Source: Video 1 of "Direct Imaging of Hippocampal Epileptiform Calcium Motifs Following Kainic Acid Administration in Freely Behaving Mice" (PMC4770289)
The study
The authors combine whole-brain EEG with calcium imaging through a head-mounted miniature microscope in hippocampal CA1 of freely behaving male mice given a seizure-inducing drug, kainic acid (KA, 15 mg/kg, subcutaneous).

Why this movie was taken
It is an overview of recordings after KA, in excerpts played in real time, from mouse M190 (KA only) and mouse M182 (the anticonvulsant valproate, 300 mg/kg, 15 min before KA). Top panel: GCaMP6f, a calcium sensor expressed in CA1 pyramidal cells under a CamKII promoter, in grey on a log-contrast scale (brighter when calcium rises). Bottom panel: traces against clock time (HH:MM:SS), with a vertical line apparently marking the current frame. Judging by the scale bars (mV and 50% dF/F), the jagged black trace is EEG and the smoother coloured trace (green or orange-red) is fluorescence; the caption does not say. Background shading probably shows EEG seizure score, as in the paper's figures. Excerpts come from different times and animals, so the clock jumps. No length scale is visible in the frames checked.

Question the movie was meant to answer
What does calcium activity in CA1 look like after KA, in single cells and across the field, how does it relate to the EEG, and does valproate pre-treatment change it?

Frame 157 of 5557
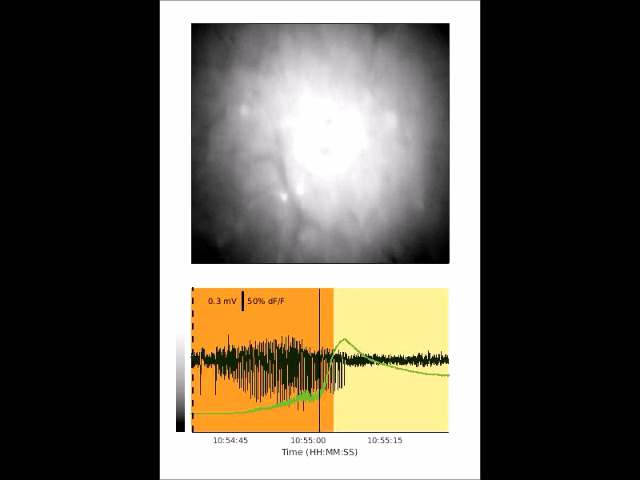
CA1 pyramidal cells normally fire sparsely: CA3 and entorhinal inputs excite them, while local interneurons restrain them. Spikes and NMDA-receptor currents admit calcium, which GCaMP6f reports; pumps and buffers then clear it. From other work, kainic acid depolarizes hippocampal neurons through kainate receptors, strongly in CA3, whose recurrent axons can recruit CA1 in synchrony. The experiment asks how that drive loads CA1 cells with calcium, alongside brain-wide EEG, and whether valproate, thought to boost GABA signalling and limit sodium-channel firing, prevents it.

Here CA1 in M190, the KA-only mouse, is still at its calcium baseline, at the very start of the excerpt near 10:54:37. The dashed cursor sits at the left edge of the traces, where GCaMP6f is flat and the EEG is low in amplitude. The bright centre is therefore mostly resting fluorescence from neuropil and out-of-focus cells, with a few somata and a probable vessel visible through it. Each image appears to be scaled to its own brightest and dimmest points, so brightness shows which tissue stands out within a frame, and the plotted trace has to be used for change over time.

The traces drawn to the right of the cursor show the EEG building into dense spikes, calcium following with a delay, and a much larger calcium surge just as the spikes end.

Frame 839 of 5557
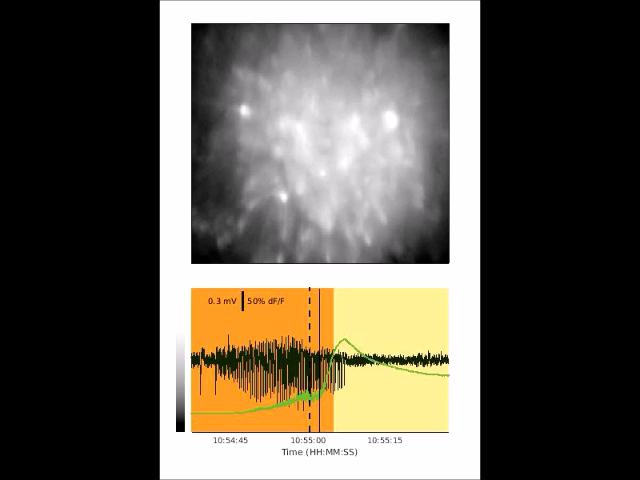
CA1 pyramidal cells are being recruited into a growing seizure, and their calcium inflow is outpacing clearance. EEG spiking builds from about 10:54:43, and the field-wide calcium trace leaves baseline some three to five seconds later. It passes about 10% at 10:54:50 and reaches 40–50% by 10:54:59, with a fast ripple suggesting calcium pulses paired with bursts.

Recruitment starts in a few cells. Around 10:54:50 an elongated, process-like structure beside the vessel flares for a second or two. By 10:54:55 a large soma and its neighbours on the opposite side outshine the rest of CA1, and by 10:54:58–10:55:00 somata and processes are bright across most of the field. That could be spreading recruitment or successive bursts engaging different subsets. Each image is scaled to its own brightest point, so the surrounding tissue looks darker because these cells have pulled ahead of it, although total calcium is rising.

Probably, recurrent excitation is overwhelming interneuron restraint, and each burst adds calcium before the last has cleared.

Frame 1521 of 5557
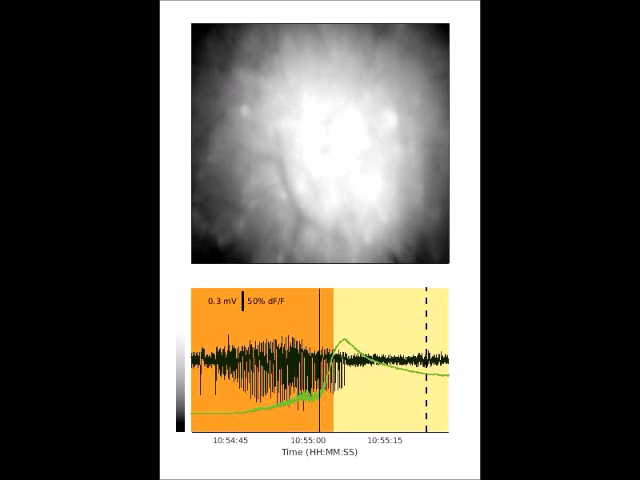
A wave of calcium has swept through CA1, leaving the pyramidal cells heavily loaded after the EEG seizure stopped. It enters from the margin beyond the larger bright soma at about 10:55:02.6, engulfs that soma within a second behind a sharp border, and advances to the vessel side by about 10:55:06.6. It therefore takes roughly four seconds to cross the field, moving steadily in one direction. The field-wide trace's steep climb to roughly 190% partly reflects tissue being added as the front advances, unlike the earlier burst-by-burst build-up.

The front resembles spreading depolarization, in which potassium and glutamate leaking from overloaded cells depolarize their neighbours, and such waves end kainate seizures in the hippocampus in other work (PMC8044138, PMC10884165). That remains a guess: an ictal wavefront could look similar, and neither a slow voltage shift nor a true speed can be read here. If the field is about 0.6 mm wide, as in a similar CA1 recording (PMC4221229), the front would move somewhat faster than the 4.5–6 mm/min reported for cortical spreading depression (PMC10884165).

EEG spikes continue during the sweep and end near the calcium peak at 10:55:07, about when the front finishes crossing. By 10:55:23 EEG is small, yet calcium remains about 100% above baseline, so clearance is probably overwhelmed or inflow persists. CA1 again glows evenly, much as before the seizure, because all of it is loaded; only the trace shows the load.

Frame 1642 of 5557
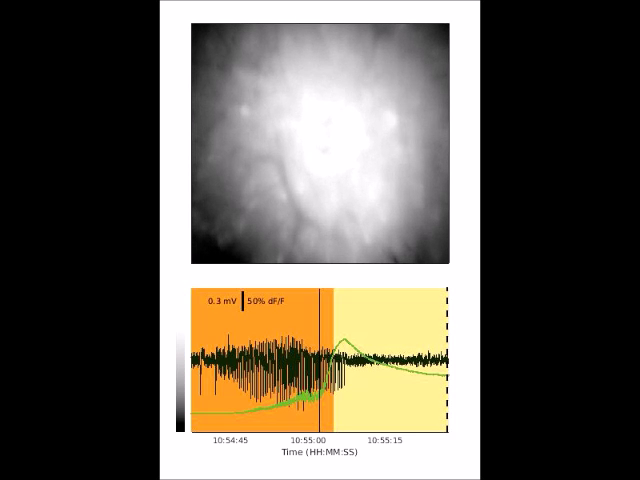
CA1 is settling into a high-calcium state after the seizure rather than returning to rest. The field-wide GCaMP6f signal fell from its peak to about 120–125% above baseline in roughly nine seconds. It then slowed, losing only some 5 percentage points over these four seconds and ending near 95% at 10:55:27. The same few somata and the probable vessel stay visible, and no new wave or flashing cells appear.

That flattening suggests that calcium removal is now almost balanced by continued entry or release. Probably pyramidal cells remain partly depolarized, with pumps and mitochondria still working through the load; slow sensor kinetics alone would not explain the plateau.

The EEG, quietest just after the last spikes, now shows slightly more irregular low-amplitude activity. Whole-brain EEG can therefore look nearly recovered while CA1 remains calcium-loaded, although it cannot show whether CA1 itself is firing. The excerpt ends before calcium recovers.

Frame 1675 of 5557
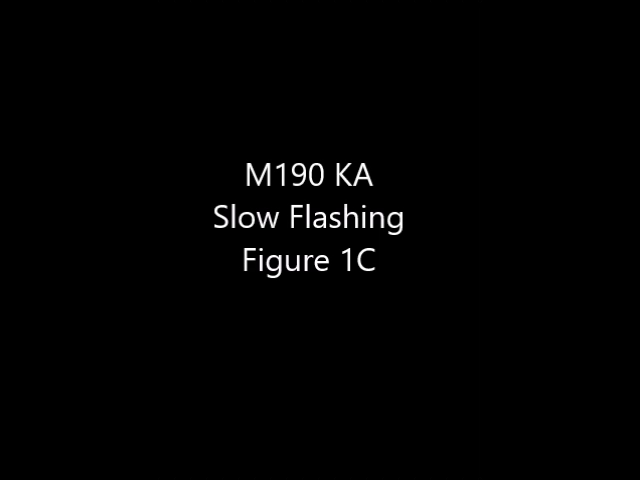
No new CA1 physiology is visible here. The pyramidal cells were still calcium-loaded when last seen, with the field-wide GCaMP6f signal still about 95% above baseline and the bright somata unchanged, so the movie leaves open how long clearance takes.

A title now introduces "slow flashing" in M190, the KA-only mouse. It does not say whether this comes before or after the seizure just shown, so it cannot be read as the next stage of recovery.

The name suggests calcium that rises and falls repeatedly, unlike the lasting load left by the wave. If so, CA1 cells would have time to pump calcium out between episodes. Bursts from CA3 that recruit many cells together, separated by inhibition and potassium-driven afterhyperpolarization, could produce this, though that is only a guess. The useful tests are whether single somata or the whole field flash, and whether each flash accompanies an EEG spike.

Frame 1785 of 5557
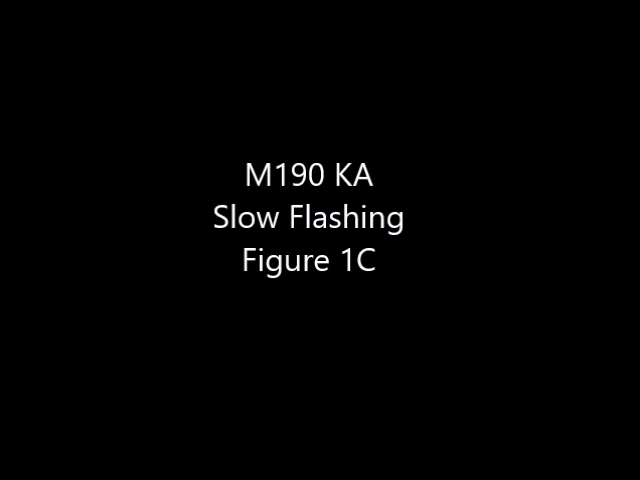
CA1 is not visible in this interval: the same "Slow Flashing" title stays up throughout, with no GCaMP6f image, EEG or clock. The pause tells us nothing about how fast the pyramidal cells unload calcium, because the next excerpt may come from a different point in M190's recording.

The first thing to check when the tissue returns is the clock and the resting calcium level between flashes. If the trace falls back to a steady floor each time, pumps and exchangers are keeping pace with inflow, and CA1 is probably being driven in separate synchronous bursts. If the floor climbs, inflow is outpacing removal, as it did during the earlier build-up. My earlier suggestion that CA3 bursts drive the flashing remains a guess, since neither CA3 nor inhibitory cells are imaged here. Fibre photometry after KA found slow flashes in CA1 but not in CA3 (PMC6418290), which argues against a simple relay from CA3 and leaves room for bursts generated within CA1.

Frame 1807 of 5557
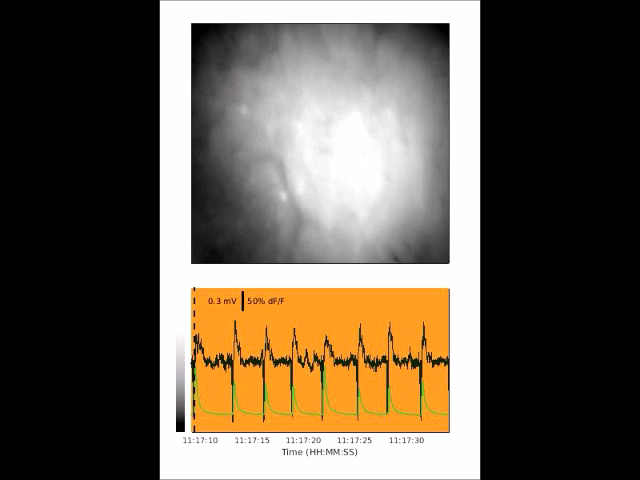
CA1 pyramidal cells are now firing in separate, population-wide bursts and clearing each calcium load before the next arrives. The clock, near 11:17:09, puts this about 22 minutes after the seizure wave. The image catches the first flash on its way up, just before the plotted peak: broad glow has replaced individual somata, and it is strongest on the side away from the vessel. The plotted trace ahead shows flashes of roughly 65–120% about every three seconds, each paired with a sharp EEG spike and a slower opposite deflection.

Calcium drops most of the way within about half a second and settles to a flat floor, so pumps and exchangers keep pace, unlike in the post-wave plateau. That floor may be a new baseline set for this excerpt, so it does not prove full recovery.

The two largest flashes are followed by the two longest pauses, about 3.8 and 3.4 s. Two cases are weak evidence, but they fit a stronger burst recruiting more inhibition or potassium-driven afterhyperpolarization, or depleting more transmitter.

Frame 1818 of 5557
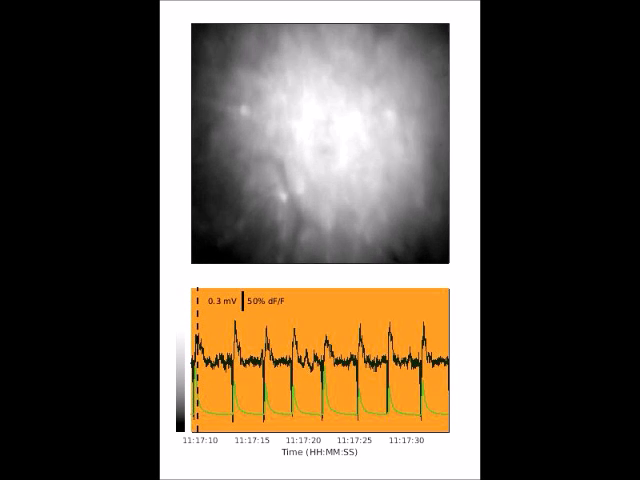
CA1 pyramidal cells are already unloading the first burst, about 0.3 s later, but not in step across the field. The tissue brightest at the previous frame, on the side away from the vessel, has lost its lead along its outer and lower edge, while tissue nearer the centre and toward the vessel is now the brightest. The somata and vessel stay in place, so movement is an unlikely cause.

The flash is therefore synchronous on the scale of its three-second interval, but local groups probably peak a fraction of a second apart. That could reflect a fast travelling burst or different firing and clearance in each group; two frames cannot decide, and part of the shift may simply be the glow fading back to its resting pattern.

The field-wide GCaMP6f trace is now falling steeply during the EEG's slow deflection. Inhibition and potassium currents are probably silencing cells then, letting pumps lower calcium. Single somata become clearer as the pooled glow fades.

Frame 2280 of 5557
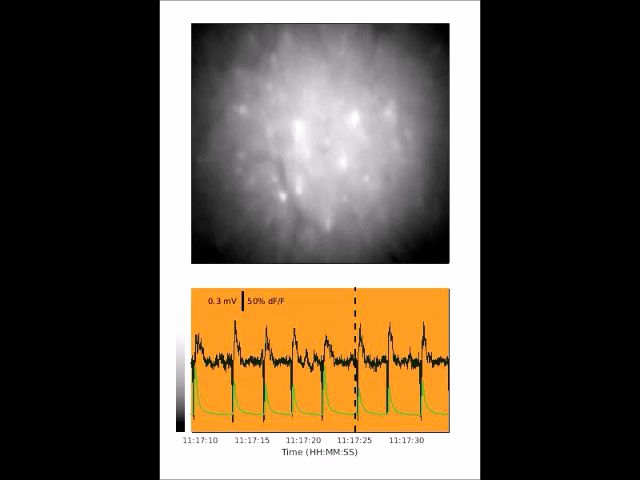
CA1 pyramidal cells keep cycling between population bursts and nearly complete calcium removal, without building up a load. Four more bursts pass in about 15 s, 2.5–3.5 s apart. The field-wide GCaMP6f trace returns to the same floor each time, so removal keeps pace with entry, although slow drift across hours could not be seen here. By 11:17:25 CA1 is at that floor, a fraction of a second before the next spike.

The same somata stand out in every quiet interval, then merge into the pooled glow after a burst, as after the large one near 11:17:22. They do not visibly flash alone, so their brightness probably reflects higher resting calcium, stronger expression or better focus.

A small EEG deflection near 11:17:20 has no matching calcium rise, so not every EEG event recruits CA1. The two largest calcium flashes accompany the lowest slow EEG waves, which weakens my idea that the slow wave's size simply tracks inhibition evoked by CA1 firing.

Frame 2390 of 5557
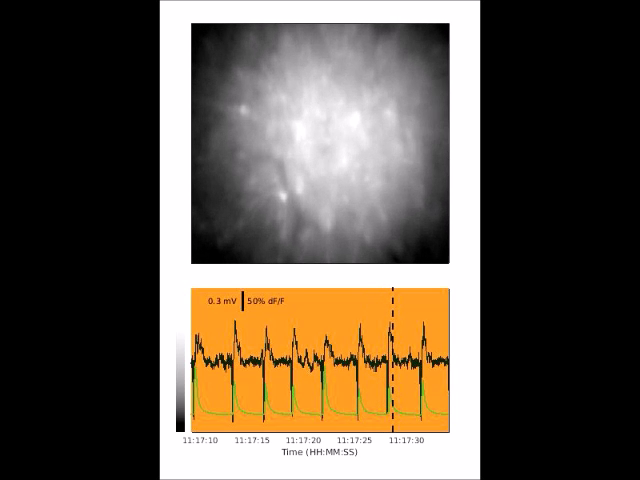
CA1 pyramidal cells complete one full burst-and-clear cycle and begin another, recruiting much the same tissue each time. The first EEG spike comes near 11:17:25.2. About 0.1 s later the tissue on the lower side, away from the vessel, is already brightest, as it was early in this excerpt's first burst. Most of the glow is gone within another third to half a second, and the remainder fades slowly back to the floor before the next spike, near 11:17:28.1. About 0.2 s into that second burst the brightest tissue lies nearer the centre, and by the current frame the flash is past its peak.

That repetition suggests a shared input, or recurrent circuit, re-engaging a largely fixed population. The bursts also seem to follow the same order each time, starting on the side away from the vessel and reaching the centre a fraction of a second later. That would fit a local group that leads each burst, but sampling is coarse and the glow also drifts toward its resting pattern as it fades, so the order is only probable. The fast-then-slow decline probably combines the sensor's kinetics with pumps, exchangers and buffers handling the remaining load.

Both flashes are moderate, roughly 65–70%, and neither leaves residue. No single soma visibly ignites before its neighbours.

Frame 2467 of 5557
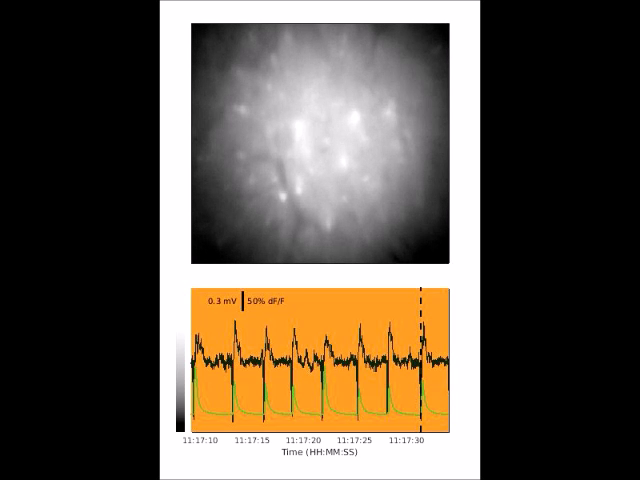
CA1 pyramidal cells have finished clearing one burst and sit at the calcium floor as the next begins. Most of the pooled glow fades within the first half second. The remainder drains over roughly another second, uncovering the same somata and the probable vessel, and the field then holds steady.

At about 11:17:31.3 the cursor reaches the next sharp EEG spike, yet CA1 has not visibly brightened. The electrical discharge therefore appears slightly ahead of the GCaMP6f signal, as expected when calcium entry and sensor binding follow firing. This small lag cannot show that the burst started outside CA1.

The slow EEG wave ended within about half a second, but CA1 stayed quiet for some two seconds more. Whatever spaces the bursts outlasts that wave: probably slow potassium currents, GABA-B inhibition, transmitter-store recovery or a wait for renewed CA3 drive. A small EEG wobble near 11:17:30 brings no calcium rise, again suggesting that only the large discharges recruit CA1 broadly.

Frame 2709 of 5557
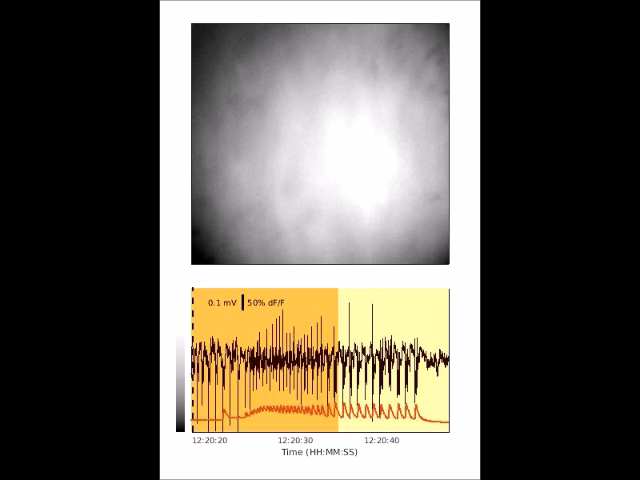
CA1 in the valproate-pretreated mouse, M182, is at its calcium floor near 12:20:18. The GCaMP6f trace is flat, so the saturated centre probably reflects resting fluorescence and display scaling, not a burst. No somata resolve through this glow, making single-cell claims unsafe. M190's excerpt ended with its last burst cleared and a new EEG spike just arriving.

In M182's plotted trace, several large EEG spikes pass with no calcium rise before one small flash, near 12:20:21.5. That complicates my suggestion that large discharges reliably recruit CA1: probably these spikes arise elsewhere, or inhibition blocks their entry.

Ahead, calcium climbs from about 12:20:24 to a rippling plateau of roughly 30–35%, as pulses outpace clearance. They then slow to about one per second, with swings deepening toward 50% as removal gains time between bursts, and stop near 12:20:44 without a surge. Valproate evidently did not abolish flashing; whether it made flashes smaller cannot be judged from two animals at unmatched times.

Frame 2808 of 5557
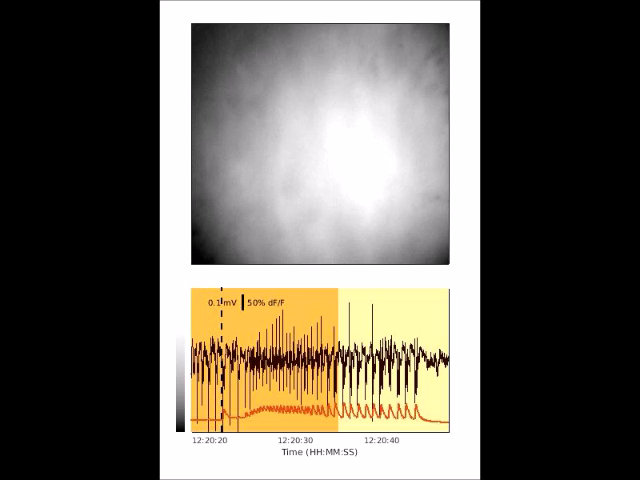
CA1 pyramidal cells in valproate-pretreated M182 stay at their calcium floor through about three seconds of strong EEG spiking, and are only now about to join in. Four or five large downward spikes pass, roughly 0.7 s apart, while the field-wide GCaMP6f trace stays flat and the tissue does not brighten beyond frame-to-frame flicker. The first small flash begins just ahead of the cursor, near 12:20:21.4, so the frame shows CA1 before any visible load.

These spikes therefore report synchrony somewhere in the brain without detectable mass firing in CA1. Probably they arise in other circuits, or arrive as input that feedforward inhibition holds below threshold. Valproate could strengthen that inhibition, but this excerpt cannot isolate its effect. Sparse firing could also go unseen beneath the diffuse, partly saturated glow.

The coming flash follows several ineffective spikes, which suggests that CA1's excitability, or the spikes' route into it, changes. Some spikes run to the panel edge, so their true sizes cannot be compared.

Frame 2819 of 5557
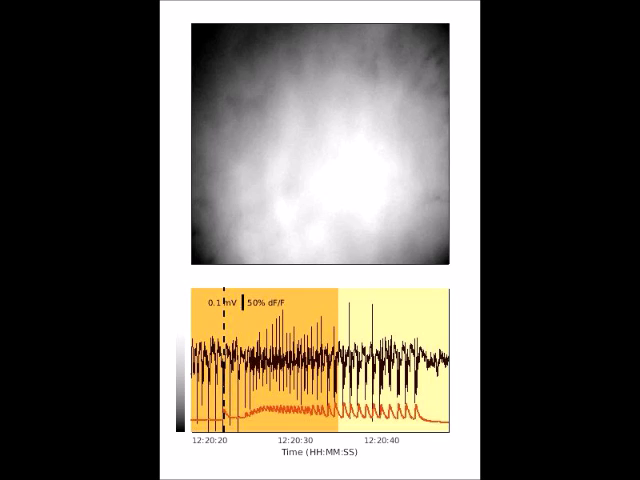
CA1 pyramidal cells in M182 have now joined the seizure activity with their first synchronous burst. Within about 0.2 s the field-wide GCaMP6f trace rises roughly 35%, peaking near 12:20:21.5 at the cursor.

The burst recruits CA1 unevenly. Calcium rises mainly in the lower central territory, where the glow spreads sideways from the already bright core and separate patches light up. The opposite side falls behind; its apparent dimming need not be a calcium fall, because each image is scaled to its own brightest and dimmest points. Tissue landmarks stay roughly in place, so large movement is unlikely. The patches are too diffuse to call single somata.

Probably one local group crossed threshold through its own recurrent or CA3 input while inhibition held its neighbours back.

In the plotted trace ahead, calcium falls within a second to slightly above its earlier floor, and two large EEG spikes pass without another flash. Big spikes therefore still do not guarantee CA1 firing, perhaps because this burst left the cells temporarily refractory.

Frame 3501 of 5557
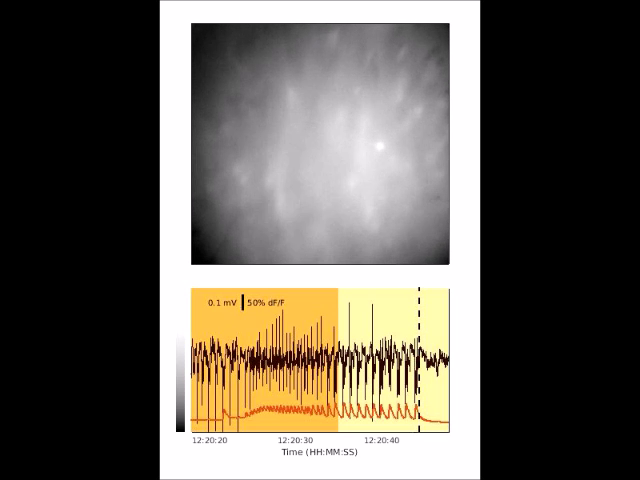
CA1 in M182 has run through a whole seizure and is clearing its last burst, at about 12:20:44, as EEG spiking stops. During rapid spiking the GCaMP6f trace stayed on a rippling plateau because each pulse arrived before the last had cleared. From about 12:20:33 the bursts slowed to roughly one per second, each paired with a large downward EEG deflection, and calcium fell nearly to its floor between them. CA1, which had ignored several early spikes, thus became locked to the discharge. Accumulating potassium currents or slower transmitter recovery probably lengthened the pauses.

No calcium front crosses the tissue, and the plotted tail falls to slightly below the starting floor, unlike M190's lasting load. Valproate may contribute, but this comparison cannot show it.

One compact soma pulls ahead of the rest of CA1 from about 12:20:28, some four seconds into the build-up, and stays its brightest point. Before the seizure nothing stood out above the core at that spot, so this cell probably took up much more calcium than its neighbours during the seizure and clears it slowly, although strong expression cannot be excluded. The surroundings look darker only because each image is scaled to its brightest point.

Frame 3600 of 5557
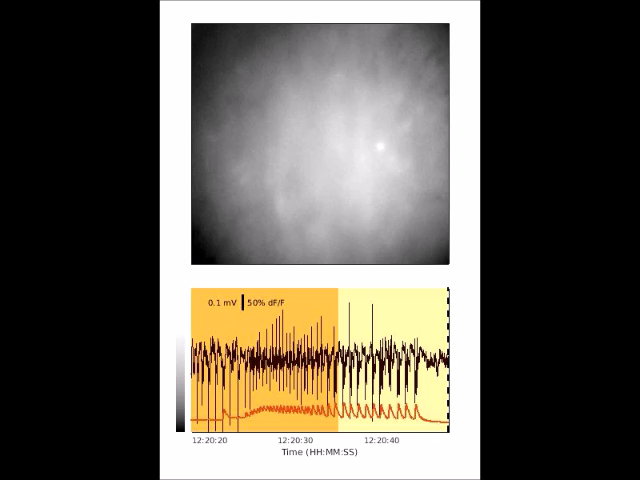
CA1 pyramidal cells in M182 are clearing the seizure's last calcium and falling quiet, with no late wave. Over about 3.3 s the field-wide GCaMP6f trace falls quickly, then more slowly, levelling off by 12:20:47 roughly 5–10% below its pre-seizure floor. That is also below the troughs between the last bursts, so those one-second pauses were too short to remove a small residual load.

The diffuse, elongated patches fade as the calcium falls, so they were probably somata and processes loaded by the bursts. The compact soma remains the brightest point in CA1. Because it emerged only during the seizure, it is probably a heavily loaded cell that clears calcium more slowly than its neighbours or is still firing; resting brightness or strong expression alone would have made it stand out before the seizure too, unless the bright core hid it.

EEG is now small and irregular, without spikes. Potassium currents, adenosine or lingering inhibition probably suppress even background firing, which could lower the floor, but bleaching or a slight focus change could too. Recovery here tracks the EEG, unlike in M190, although valproate's role remains unproven.

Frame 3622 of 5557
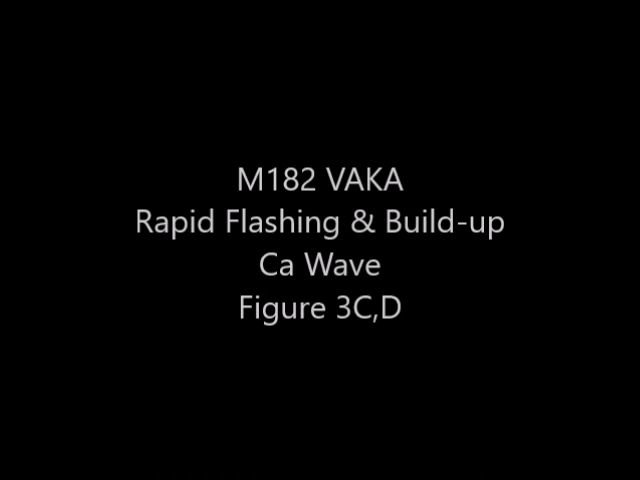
CA1 is not visible here. M182's pyramidal cells were last seen quiet, with calcium slightly below its pre-seizure floor, and nothing shows how long that lasted.

A title now announces rapid flashing, build-up and a calcium wave in this same valproate-pretreated mouse ("VAKA", presumably valproate plus KA). If the tissue bears it out, this weakens my suggestion that valproate helped M182 escape M190's lasting load: the drug would not have made CA1 incapable of a wave, and the difference could lie between individual seizures.

One possible reason is that a wave needs calcium and extracellular potassium to pass a threshold. The seizure just shown slowed into separate bursts, which probably gave pumps and glia time to keep up. The useful test is whether rapid bursts now stack without that slowing before a front appears, and whether calcium stays high once EEG spiking stops. The clock must also show whether this seizure came earlier or later, as valproate levels change with time.

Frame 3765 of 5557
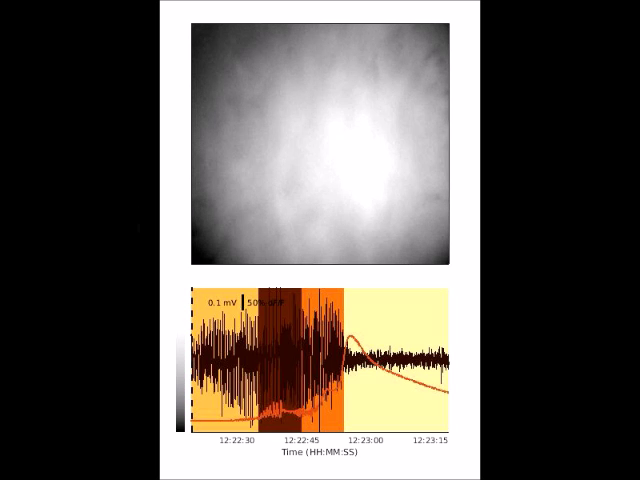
CA1 pyramidal cells in valproate-pretreated M182 are again at their calcium floor while the EEG is already spiking. The dashed cursor sits near 12:22:19, only about 90 s after the last excerpt, so a large fall in valproate level is unlikely to explain different outcomes. The compact soma no longer stands out from the bright core, so it has probably cleared most of its seizure load in the gap.

In the plotted trace ahead, GCaMP6f stays nearly flat for another 10 s or so, again showing EEG spiking without detectable mass CA1 recruitment. Calcium then ripples up to peaks of roughly 55–60%, reaches about 100% by 12:22:53, and surges to about 260% near 12:22:56, just after large EEG spiking collapses. It is still roughly 85–90% above baseline at 12:23:19. Valproate therefore did not prevent a large, lasting load like M190's. The preceding seizure may have left CA1 primed, perhaps through weakened inhibition or disturbed potassium, but that is a guess.

